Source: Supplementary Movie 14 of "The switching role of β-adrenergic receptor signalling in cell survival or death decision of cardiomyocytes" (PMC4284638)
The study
The authors combine a mathematical model with experiments on cultured adult rat ventricular cardiomyocytes to ask how β-adrenergic receptor stimulation affects cell survival or death. They stimulate the cells with isoproterenol (ISO), which activates both β1- and β2-receptors, and use inhibitors and receptor blockers to test parts of the pathway.

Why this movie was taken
It belongs to the receptor-blocker experiments. Two conditions are merged side by side: left, 100 nM ISO alone (label "ISO 100 nM"); right, cells pre-incubated with metoprolol, a selective β1-blocker (10 µM according to the text), then given 100 nM ISO (label "Meto + ISO 100 nM"). The greyscale images show no fluorescent marker and look like transmitted light. In the study, rod-shaped cells with intact sarcomeric structure were counted as surviving. Automated microscopy, one frame per hour for 12 h; printed clock 0:00 to 12:00 (h:min). No scale bar in the frames seen.

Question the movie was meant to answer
Does pre-incubation with the β1-blocker change the shape or survival of cardiomyocytes during 12 h with 100 nM ISO, compared with ISO alone?

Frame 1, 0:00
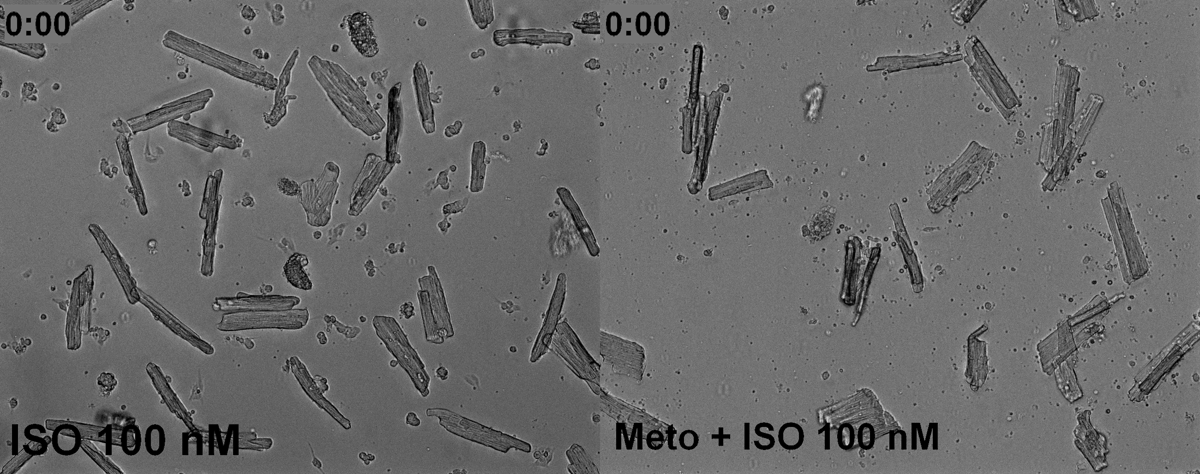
These are adult rat ventricular cardiomyocytes, isolated from the heart and lying singly or in small clumps. Each is packed with myofibrils whose sarcomeres shorten when calcium enters through L-type channels and triggers release from the sarcoplasmic reticulum. A resting cell stays long only while its ATP supply, calcium pumps and membrane keep calcium low; if these fail, the myofibrils hypercontract and the rod collapses into a rounded mass.

Isoproterenol drives both β-receptors. From other work, β1 acts through Gs, cAMP and PKA to raise calcium cycling, and when sustained can promote death through calcium overload and CaMKII. β2 also couples to Gi, which can support survival through PI3K and Akt. Metoprolol should block mainly β1, so the comparison asks how much of the response to ISO needs that receptor.

At 0:00 most cells in both conditions are still relaxed rods, many with the lengthwise grain of myofibrils and the blunt or stepped ends where they once joined neighbours. A few dark, granular, rounded cells in the ISO field, and a granular body in the metoprolol field, were probably damaged during isolation, so they belong to the baseline. The metoprolol field holds fewer cells, so survival should be judged as a fraction of the starting rods.

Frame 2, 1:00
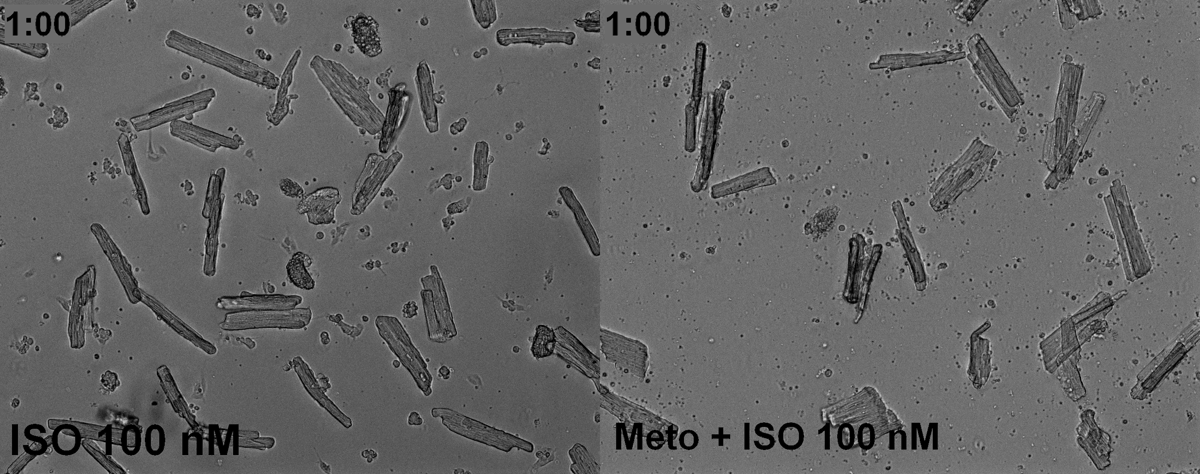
Within the first hour of ISO alone, one cardiomyocyte has lost control of contraction. The slender rod lying against a neighbour near the boundary with the metoprolol field is now a short, dark, rounded mass, while the neighbour stays long. This looks like hypercontracture: its myofibrils probably shortened without relaxing because calcium overwhelmed the pumps or ATP ran down. A pale, irregular cell near the middle of the ISO field has also shrunk into a compact, ragged body, but it already looked abnormal at 0:00, so isolation damage may have contributed.

Most ISO rods keep their length and lengthwise grain, so the stimulus has not tipped the whole population; cells probably differ in their calcium and energy reserves. None of the metoprolol-treated rods clearly collapses. That is compatible with β1 driving the early losses, but one or two events among few cells cannot yet separate the drug's effect from chance.

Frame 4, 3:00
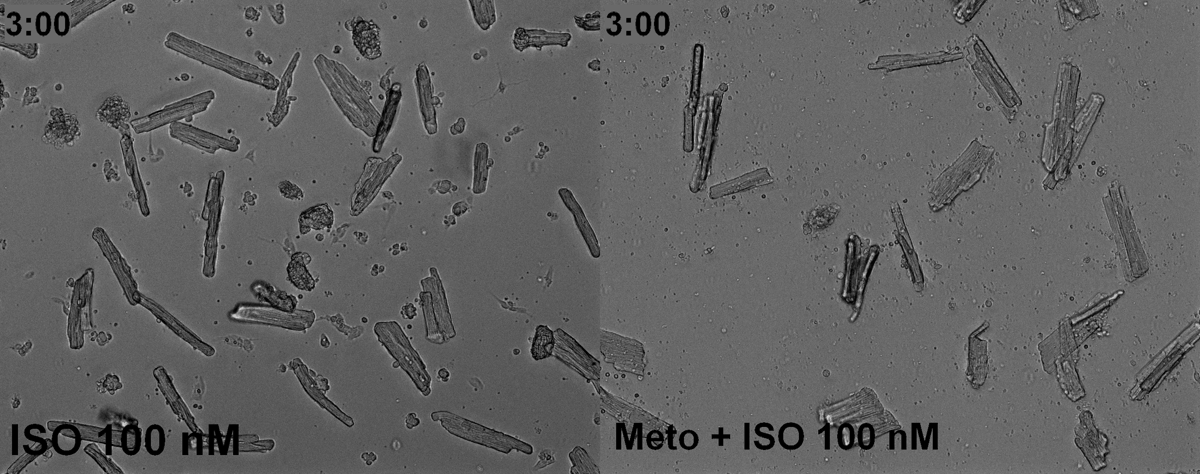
ISO-treated cardiomyocytes keep failing one at a time. By 2:00, one of the two rods lying side by side in the lower middle of the field has crumpled into a short, ragged mass, while its neighbour shifts but stays long. By 3:00, a rod near the upper edge by the metoprolol field has lost about a quarter of its length, with one end a dark, granular knot, as if hypercontracture began there. The already abnormal pale cell compacts further by 2:00. Each rod's collapse fits within an hourly gap and does not reverse, suggesting that a cell copes until its calcium removal or ATP supply fails, after which its myofibrils lock short.

Two granular bodies at the far side of the ISO field probably drifted in, since no rod there was lost, so they should not count as deaths.

The metoprolol-treated rods keep their shape. The granular patch at the end of the lower overlapping group was already there at 0:00, so it is probably isolation damage or a remnant and does not count as a new death. Protection by β1 blockade remains plausible, though the cells are few.

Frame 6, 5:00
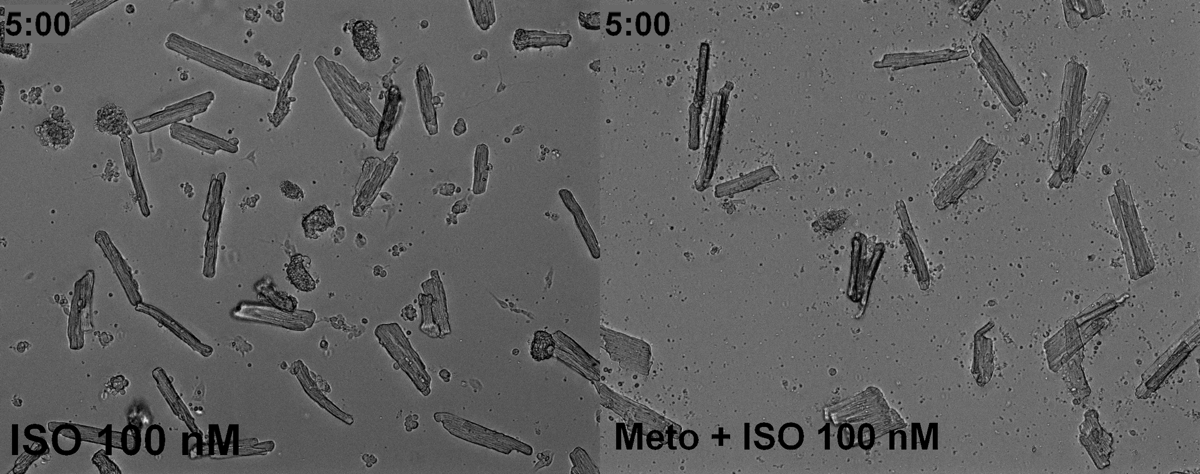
The losses under ISO continue between 3:00 and 5:00, and they now come close together. By 4:00, two rods in the lower corner, both partly cut off by the lower edge, have shortened into thick, compact bodies within the same hour. The long rod whose side they had both reached keeps its form. By 5:00, a cell cut by the upper corner on that same far side, whose blunt end had been pulling back since 2:00, is dark and granular. These are probably hypercontractures, although the parts beyond the edges are hidden.

The smaller cell of a short overlapping pair fails differently. It narrows at the waist, swells at both ends and has lost about a quarter of its starting length by 5:00, so contracture here seems to advance over hours, perhaps because ATP or calcium removal declines slowly. Cells that had already collapsed stay short, as expected if their myofibrils are locked. Most other rods still keep relaxed sarcomeres and may have larger reserves.

The metoprolol-treated rods keep their length through both hours. The specks that stand out at 5:00 probably reflect focus or settling debris, since no cell breaks up beside them. The contrast with ISO alone grows, though still from few cells.

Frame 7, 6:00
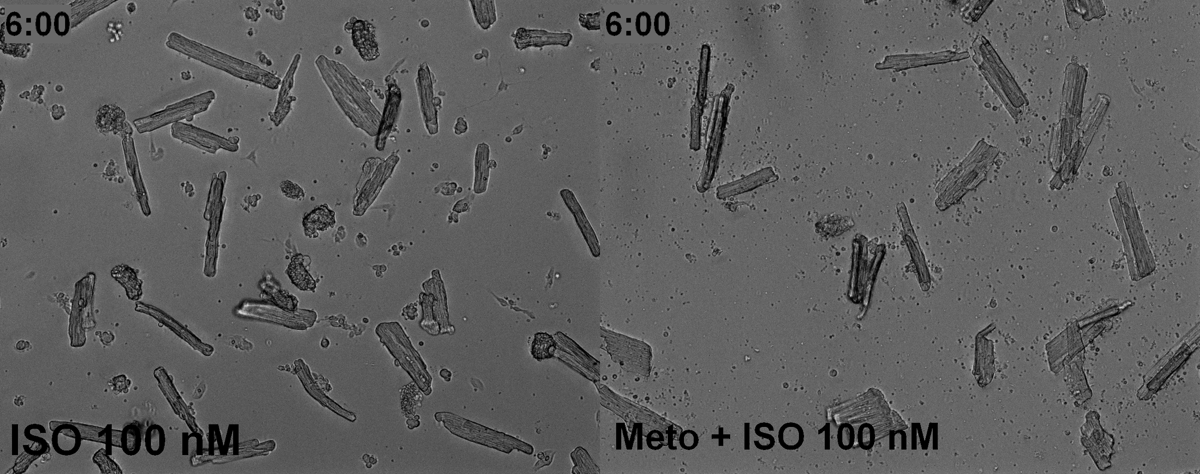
Another ISO-treated cardiomyocyte fails. On the far side of the field from the metoprolol cells, the upper of two rods lying end to end shrinks to under half its length and becomes a thick, blebbed, granular mass. Its free end has pulled in toward the end that touched its neighbour, as expected if the myofibrils hypercontracted while that end stayed anchored. This rod looked normal for five hours, which suggests slow exhaustion of its calcium removal or ATP rather than isolation damage alone.

The neighbour stays long. In other work, hypercontracture can spread between paired heart cells through gap junctions (PMC12325465); here these were probably lost during isolation or closed as calcium rose. In the short overlapping pair, by contrast, the larger cell now blebs at one end and has begun to shorten beside its failing partner. One of the loose granular bodies has gone, supporting the earlier reading that it was drifting.

No metoprolol-treated rod collapses, adding modest support for β1 driving the losses.

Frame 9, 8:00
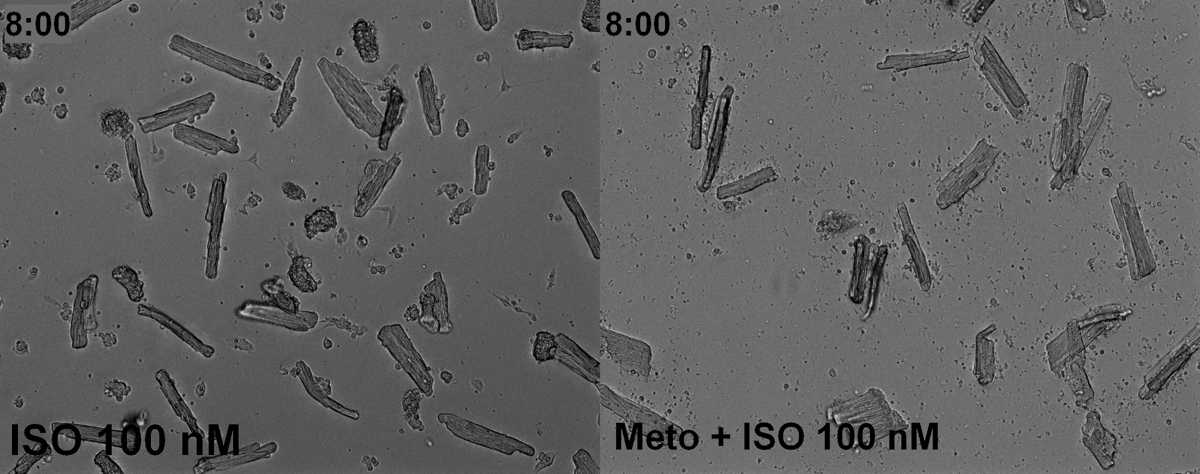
Between 6:00 and 8:00 no rod lying wholly within either field collapses abruptly, so most survivors still keep calcium low and their sarcomeres relaxed. Slow failure continues under ISO: in the short overlapping pair, the smaller cell is now a thin waist between two swollen ends, and the larger one keeps its blebbed end. At the upper corner beside the metoprolol field, a ragged cell cut by the edge becomes a much larger dark, granular mass by 7:00. It may have collapsed and drawn in its hidden part, or a dead cell may have rolled in.

The neighbour of the rod that failed at 6:00 stays long, and by 8:00 a clear gap separates it from the collapsed mass, so the two are no longer joined. The dark rod lying against a broad cell in the upper field keeps its length.

The lower rate of abrupt loss could mean that the vulnerable cells have already failed, or that the drive has weakened: receptors desensitise, and isoproterenol can oxidise in medium.

With metoprolol, most rods keep their form, but the upper member of the lower overlapping group bows by 7:00. It does not shorten into a mass, so this could be slow injury or loss of grip on the dish.

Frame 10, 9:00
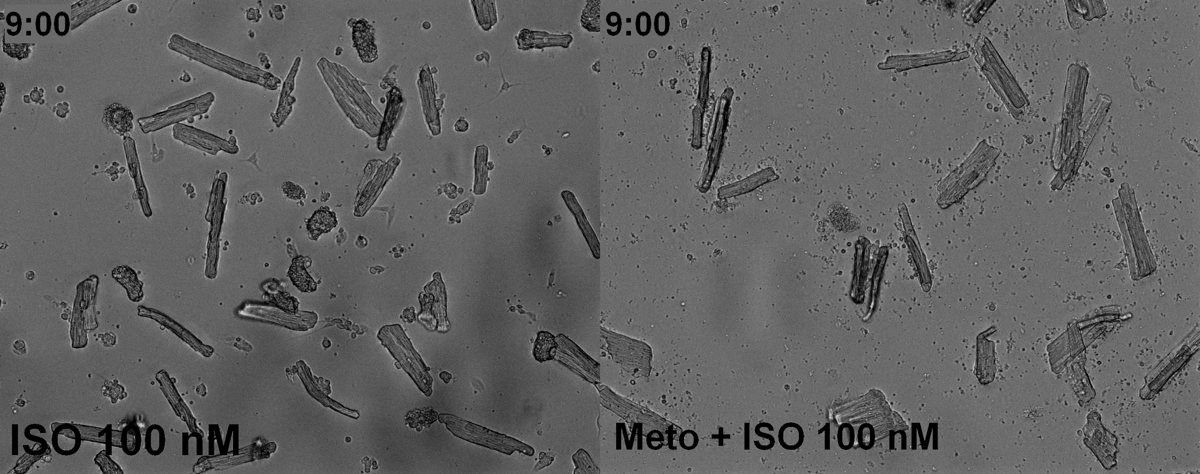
Most rods in both conditions still hold calcium low and keep their myofibrils relaxed, and there is again no abrupt collapse. The exception under ISO is the short overlapping pair, where the smaller cell keeps contracting into two lumps and the larger has now lost nearly a fifth of its starting length, so contracture there is still advancing.

The granular clump that lay at the end of a broad rod now sits against the tip of a neighbouring long rod. Both rods keep their full length, so this is a loose cell remnant shifting, not a new collapse. The survivor beside the cell that failed at 6:00 stays long, now clearly separated from the hypercontracted mass.

A rod near the lower edge of the ISO field has an end that looks darker and more granular. That could be the start of local hypercontracture, but it could also be debris on the cell, so I would not count it yet.

With metoprolol, the bowed group stays bent and the other rods are unchanged, while the granular body already damaged at baseline turns and shifts, as a loose remnant would. This hour adds little to the case for β1-driven death. The broad shading is out of focus and does not reflect the cells.

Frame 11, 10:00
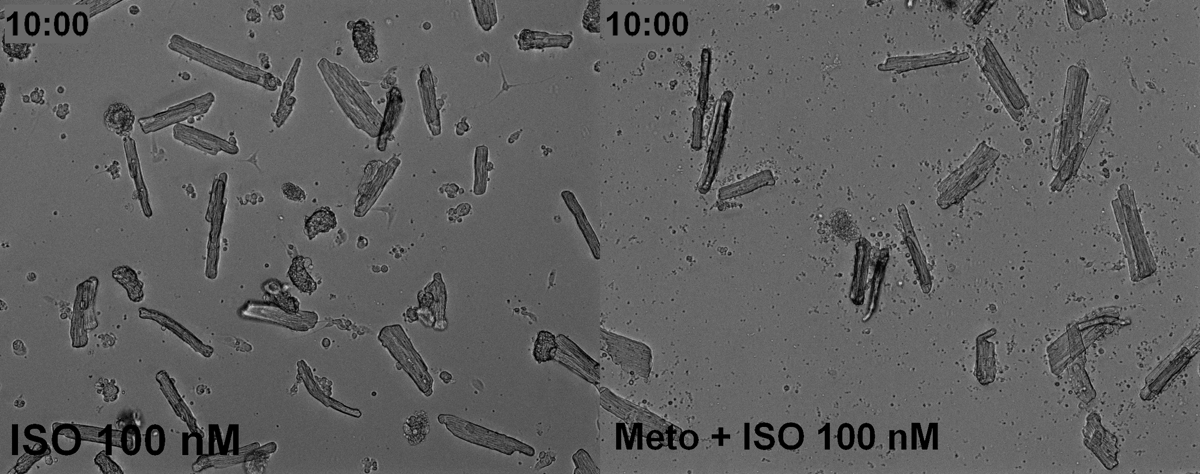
With metoprolol, the main event is a loss from the dish: the broad, striated cell or small stack of cells near the lower edge, which had kept its form since 0:00, is gone, and only specks remain where it lay. No rounded or granular body is left in its place, so it probably detached and floated away rather than hypercontracting there. Its fate is unknown, and it should be neither scored as a death nor counted among the survivors. Poor adhesion can accompany injury, but medium movement alone could lift a weakly attached cell. The lower overlapping group stays bowed; the other metoprolol-treated rods keep their length.

Under ISO, the smaller cell of the short overlapping pair folds toward a compact mass, so slow contracture continues, while no other rod clearly collapses. The granular clump that touched the tip of a long rod has moved away and loosened, while that rod keeps its blunt end and full length, confirming that the clump was a detached remnant. The dark body over the lower-edge rod has slid partly off it and the rod has not shortened, so that was also loose material.

ISO's abrupt toxicity here seems concentrated in a vulnerable subset that failed by 6:00. Fading ISO or receptor desensitisation could also explain this, so the hour does not strengthen the case for β1.

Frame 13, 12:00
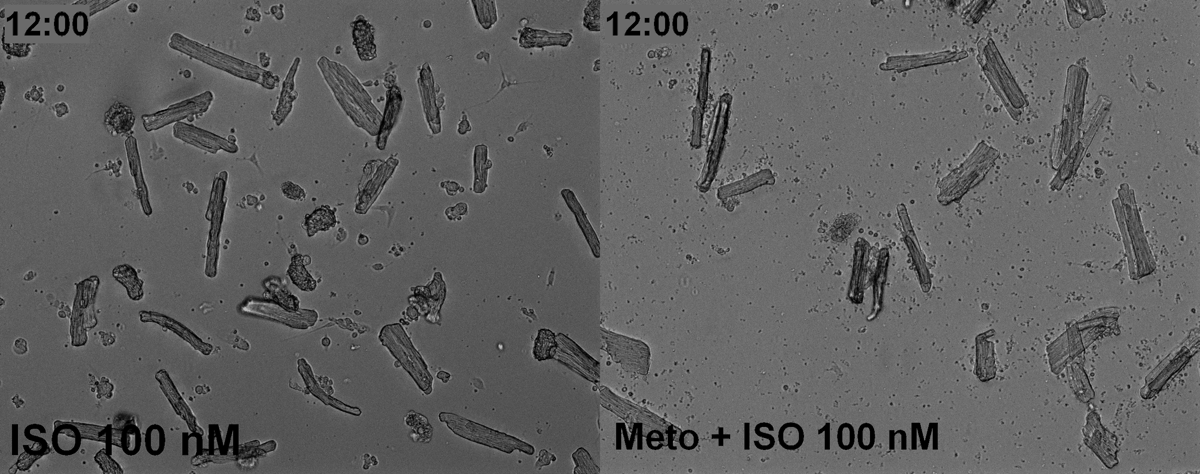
Most surviving cardiomyocytes in both conditions keep their sarcomeres relaxed to the end, but one slow death under ISO completes. In the short overlapping pair, the smaller cell is now a folded, dark, granular mass and the larger has lost about 30% of its starting length, so contracture took roughly eight hours here rather than one. A rounded granular cell appears among the ISO rods at 11:00 and is gone by 12:00; no rod is lost, so it is probably a detached dead cell drifting past. The survivor of the end-to-end pair stays a rod but is about a tenth shorter and more curved than at 6:00.

With metoprolol, the bowed member of the lower overlapping group broadens and becomes granular at its end, and the thin rod over it curls back at the tip. These may be injured cells, but they are not collapsed.

Overall, about seven ISO rods shortened or collapsed by 6:00, several of them cut by the edges, and the overlapping pair failed slowly; no metoprolol-treated rod clearly collapsed. This fits β1 driving calcium overload in a vulnerable minority, with remaining β2 signalling perhaps supporting survival. However, the metoprolol field holds fewer cells, and metoprolol's β1 selectivity is modest (PMC9519665), so 10 µM may also block β2. Rod shape also cannot reveal early apoptosis, and this movie has no untreated field.

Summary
Cardiomyocytes stay rod-shaped while their calcium pumps and ATP supply let the myofibrils relax; if either fails, the myofibrils hypercontract. From other work, ISO raises calcium cycling through β1, Gs, cAMP and PKA, while β2 can also signal through Gi, PI3K and Akt to oppose death (PMC3135092). Under ISO alone, scattered cells failed: one slender rod by 1:00, one of a side-by-side pair by 2:00, one near the upper edge by 3:00, two edge-cut rods in the lower corner by 4:00, a corner-cut cell by 5:00 and an end-to-end rod by 6:00. An already abnormal cell also compacted, and none recovered. A short overlapping pair failed slowly from about 4:00 to 12:00: the smaller cell became a folded mass and the larger lost about 30% of its length. Most other ISO rods stayed long to 12:00.

With metoprolol, most rods persisted and none collapsed into a mass. The upper member of the lower overlapping group bowed from 7:00 and was granular at its end by 12:00. A broad striated cell or stack of cells disappeared between 9:00 and 10:00, probably by detaching, so its fate is unknown.

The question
The movie answers it partly. By 6:00 about seven of roughly 35 ISO-treated rods had shortened or collapsed, and none of roughly 25 metoprolol-treated rods (my approximate counts, including cells cut by the edges). That suggests better preservation of rod shape with β1 blockade, as expected if β1 drives the toxicity. The study's companion movie at 1 µM ISO points the same way: many rods collapse with ISO alone, and most persist with metoprolol. Protection is not shown to be complete, because one metoprolol-treated cell deformed and another left the field. One small field per condition cannot exclude chance. This movie has no untreated or metoprolol-only field; in a separate untreated movie from the study some rods also collapse, so part of the loss under ISO may be background. In addition, 10 µM metoprolol may block some β2.

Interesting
First, abrupt hypercontracture mostly stayed confined to single cells. Neighbours remained rods beside masses that collapsed at 1:00, 2:00 and 6:00, although the last drew apart from its mass by 8:00 and then shortened by about a tenth. The overlapping pair, whose cells deteriorated together, is the exception. Coupling may have been lost or closed in most contacts; I am confident of the pattern, not the cause. Calcium imaging with dye transfer between touching cells would test it.

Second, two tempos of failure appear: clear abrupt collapses, all by 6:00 among fully visible rods, and one contracture that advanced over about eight hours. Fragile cells may fail first, ISO signalling may fade through desensitisation or oxidation, and the slow course may reflect gradual ATP loss. I am moderately sure of the timing. Replenishing ISO at 6:00 while recording cAMP, calcium and ATP, with untreated controls, would separate these explanations.

Third, a small cell with thin, branched processes is present in the upper ISO field from 0:00 and extends them over the following hours, keeping them to 12:00. It is probably a contaminating fibroblast or other non-muscle cell spreading on the dish, a possible source of paracrine signals. I am confident that it is a living cell, but not of its type; vimentin or PDGFRα staining and purified cultures would test it.

